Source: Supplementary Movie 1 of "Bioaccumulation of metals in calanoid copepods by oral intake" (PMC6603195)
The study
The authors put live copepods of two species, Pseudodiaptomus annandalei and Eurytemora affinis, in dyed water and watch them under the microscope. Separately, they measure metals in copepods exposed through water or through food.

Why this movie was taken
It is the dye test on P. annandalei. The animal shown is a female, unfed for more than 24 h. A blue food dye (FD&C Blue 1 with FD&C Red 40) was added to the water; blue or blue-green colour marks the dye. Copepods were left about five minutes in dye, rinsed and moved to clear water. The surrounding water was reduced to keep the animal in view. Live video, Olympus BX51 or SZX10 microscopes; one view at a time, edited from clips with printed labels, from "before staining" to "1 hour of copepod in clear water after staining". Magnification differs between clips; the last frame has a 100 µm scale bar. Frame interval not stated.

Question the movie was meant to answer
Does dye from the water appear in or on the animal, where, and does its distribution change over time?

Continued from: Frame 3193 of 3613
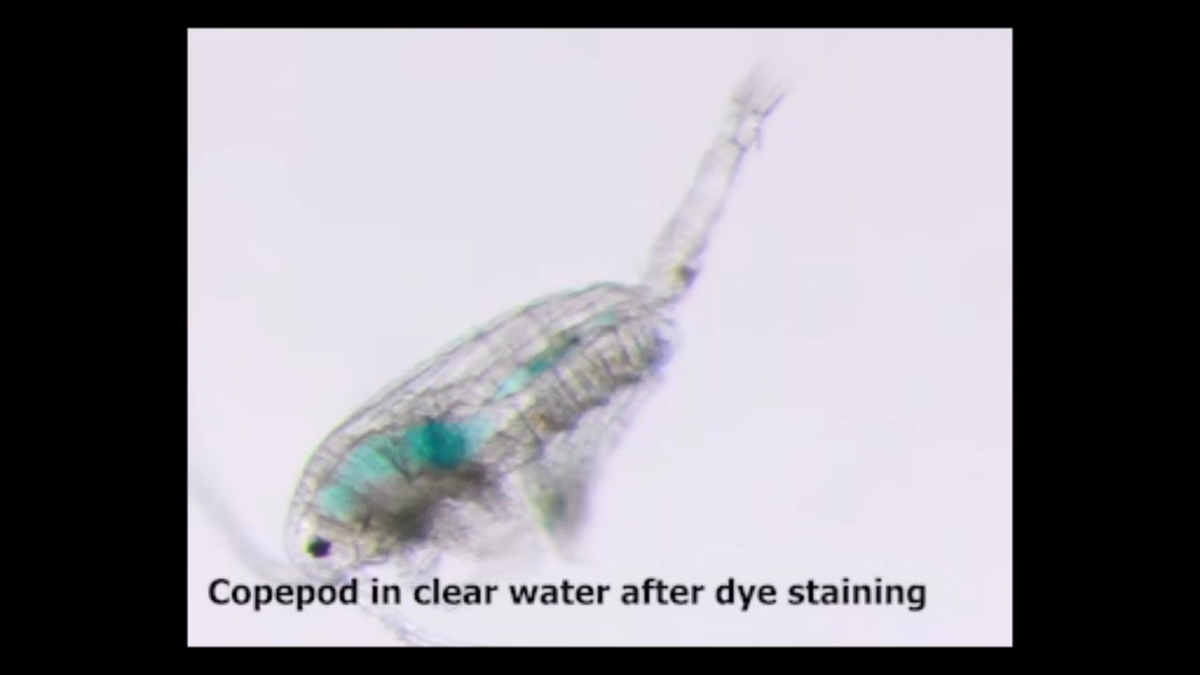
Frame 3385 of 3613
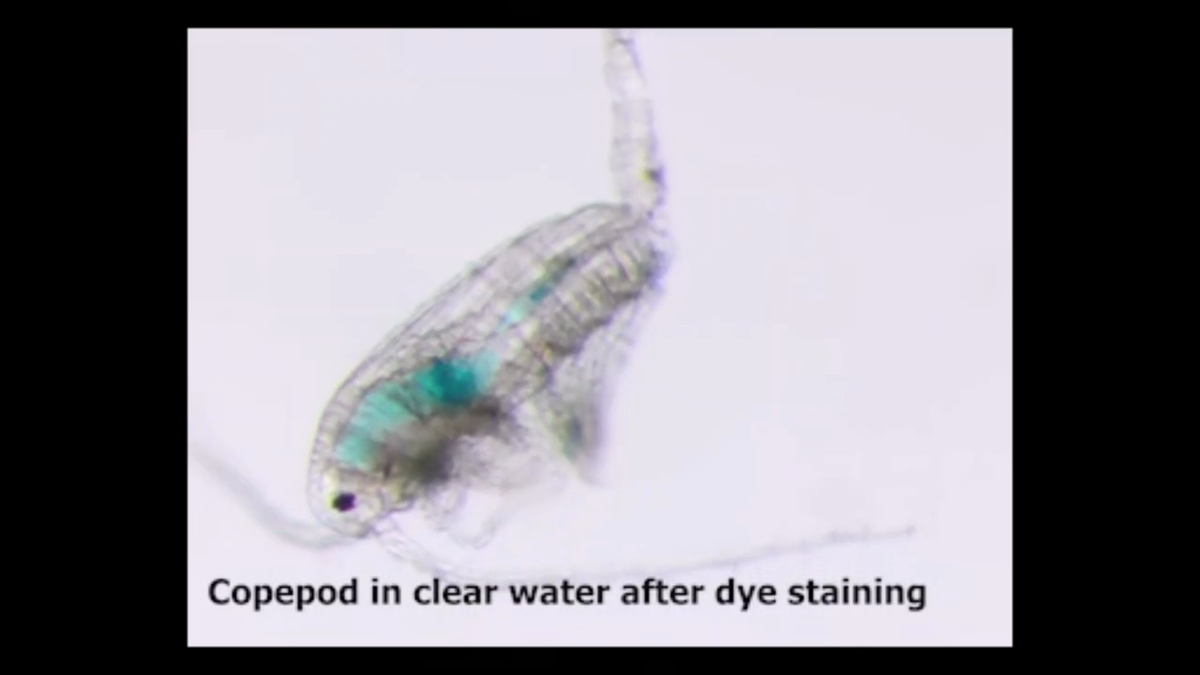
The female's rear midgut is shuttling its contents back and forth instead of emptying. Dark greenish material first gathers at the front of the slender slug, then lies farther back as pale dyed fluid reappears ahead of it, and at one point fluid also shows behind it, near the waist. Its later positions shift again without lasting progress toward the tail. Such movement inside a narrow tube fits loose residue carried in dyed fluid by reversing gut contractions, and makes overlapping gut folds a less likely explanation. No compact pellet forms.

The dark pool in the front midgut stays rounded, with only slight changes in its pale rear fringe, so there is no clear net exchange between pools.

Her tail bends toward her back by more than her trunk turns, probably through trunk muscle. The visible part stays colourless and free of residue, which weakens my suggestion that this bending belongs specifically to defecation. Tissue around the gut shows no dye, and the limb tuft keeps its faint tint.

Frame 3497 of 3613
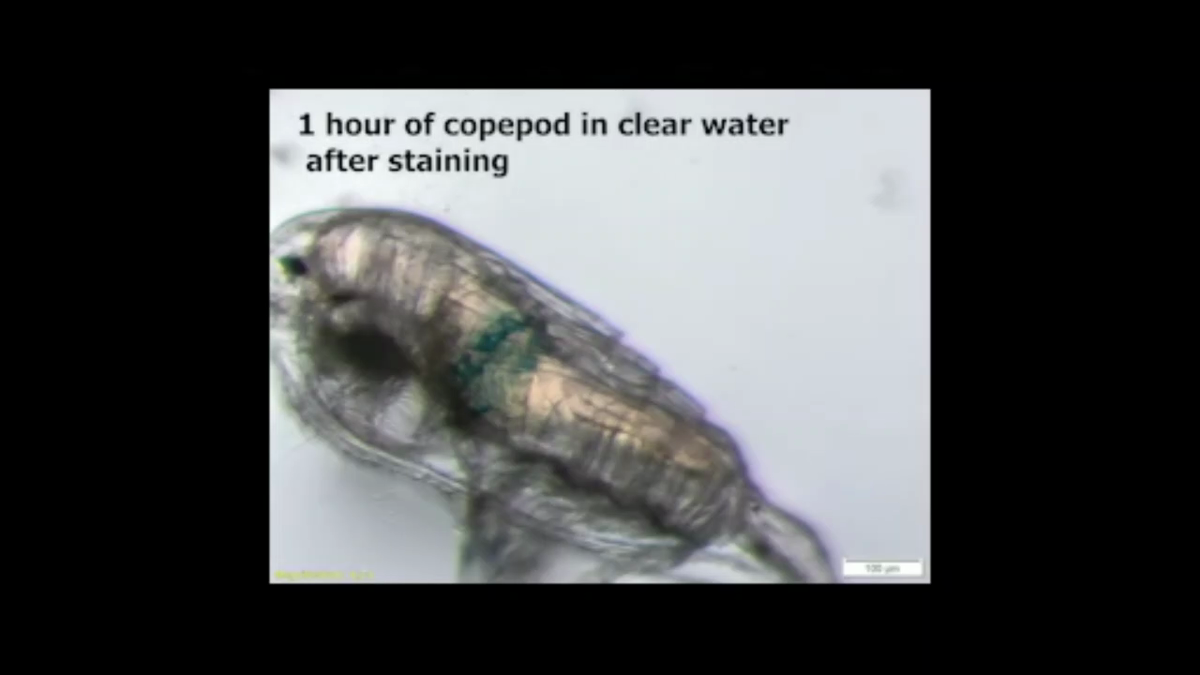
By one hour in clear water, the female's midgut has lost most of its visible dye but keeps a short band near mid-trunk, less than about 100 µm long. The stretch behind her eye and the rear midgut, both dyed earlier, now show no blue, and neither do her surrounding tissue and the visible part of her tail. Voiding through the anus is the likeliest route; dilution, a colour change or absorption of traces could contribute, and the clearance itself is unseen. This view is a single still image, so it cannot show whether the gut is still moving.

The remaining dye forms a mottled, dark-edged network close to where the dark pool lay. In other calanoids, the middle midgut carries large vacuolated cells, so dye may be held in or on the gut wall, though lumen residue caught between folds could look the same. My reading of that pool as simply thicker fluid may therefore be incomplete.

Just before the cut, a view along her body confirmed dye on the midline, in the gut, with a thread reaching the rear trunk and little movement. At one hour the end of her limb tuft, where the tint lay, is cut off by the edge of the view, so whether surface-held dye has washed off cannot be judged.

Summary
The copepod's gut works as a muscular tube that takes in water, mixes it, and voids residue from the anus. The female carried no recognisable dye before staining (frame 1). While she was immersed, a distinctly dyed lobe showed in her front trunk beside colourless tissue, and a dyed arc then reached from it to behind the eye (257-353). After rinsing, dye lay in a sharply bounded anterior midgut (441-537), probably swallowed by mouth. The midgut kneaded this fluid with little net transport, its front section repeatedly paling and refilling and its rear end repeatedly narrowing (537-1617). By 2057 a brown rod had moved through the hindgut and out as a pellet, and dye had run back almost to the waist. The midgut then split the dye into two pulsing pools (2497). A second defecation (2705-3185) again went with dye filling the rear midgut, and residue later shuttled back and forth there (3385). In the one-hour view (3497), a still image, only a mottled mid-trunk band remained. Frame numbers give order only, since cuts hide elapsed time; one hour is the only labelled duration.

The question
The movie answers clearly that waterborne dye enters an unfed female's gut: it is absent in frame 1 and sits inside a bounded tube after rinsing (441, 537). Her limb tuft also keeps a tint, probably held among setae, through most of the movie; its tip is out of view at one hour. Distribution changes clearly too, from front midgut to nearly the waist (2057, 3185), then to a restricted band at one hour (3497). The answer is partial on route and fate. Swallowing is never seen directly, although the initially undyed rear gut and tail favour the mouth over the anus. How the dye cleared is unseen, and continuity of the individual across cuts is assumed. One hour is not a general clearing time: in the companion movie of *Eurytemora affinis*, front and rear gut are still strongly dyed at one hour, and a faint tint remains at four and a half hours. Undyed surrounding tissue shows no visible leakage, but does not exclude trace absorption or metal uptake.

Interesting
First, dye twice advanced into the rear midgut around a defecation (2057, 3185). Most of the first advance came while the pellet was still in the tail; the second completed only as the pellet came clear of it. Both followed departure of residue from the rear midgut, so emptying may release a contracted gut segment, or one peristaltic programme may drive both. The association is well supported, its cause uncertain. Continuous timed imaging of gut-wall width and dye position in several animals would test this.

Second, the one-hour dye forms a dark-edged network in a short midgut band (3497). Vacuolated cells, known from other calanoids' midguts, may retain solutes there, making it a candidate site for metal handling. Confidence is low, as residue between folds could look alike. Sections or confocal imaging with a fluorescent tracer, alongside metal mapping, would separate these.

Third, the pellets looked brown or dull greenish, without distinct blue, while dyed fluid stayed forward (2057, 3185). The gut may void compact residue while retaining fluid. Confidence is moderate, since residue could mask dye. Measuring dye in collected pellets and in the rinse water would test it.

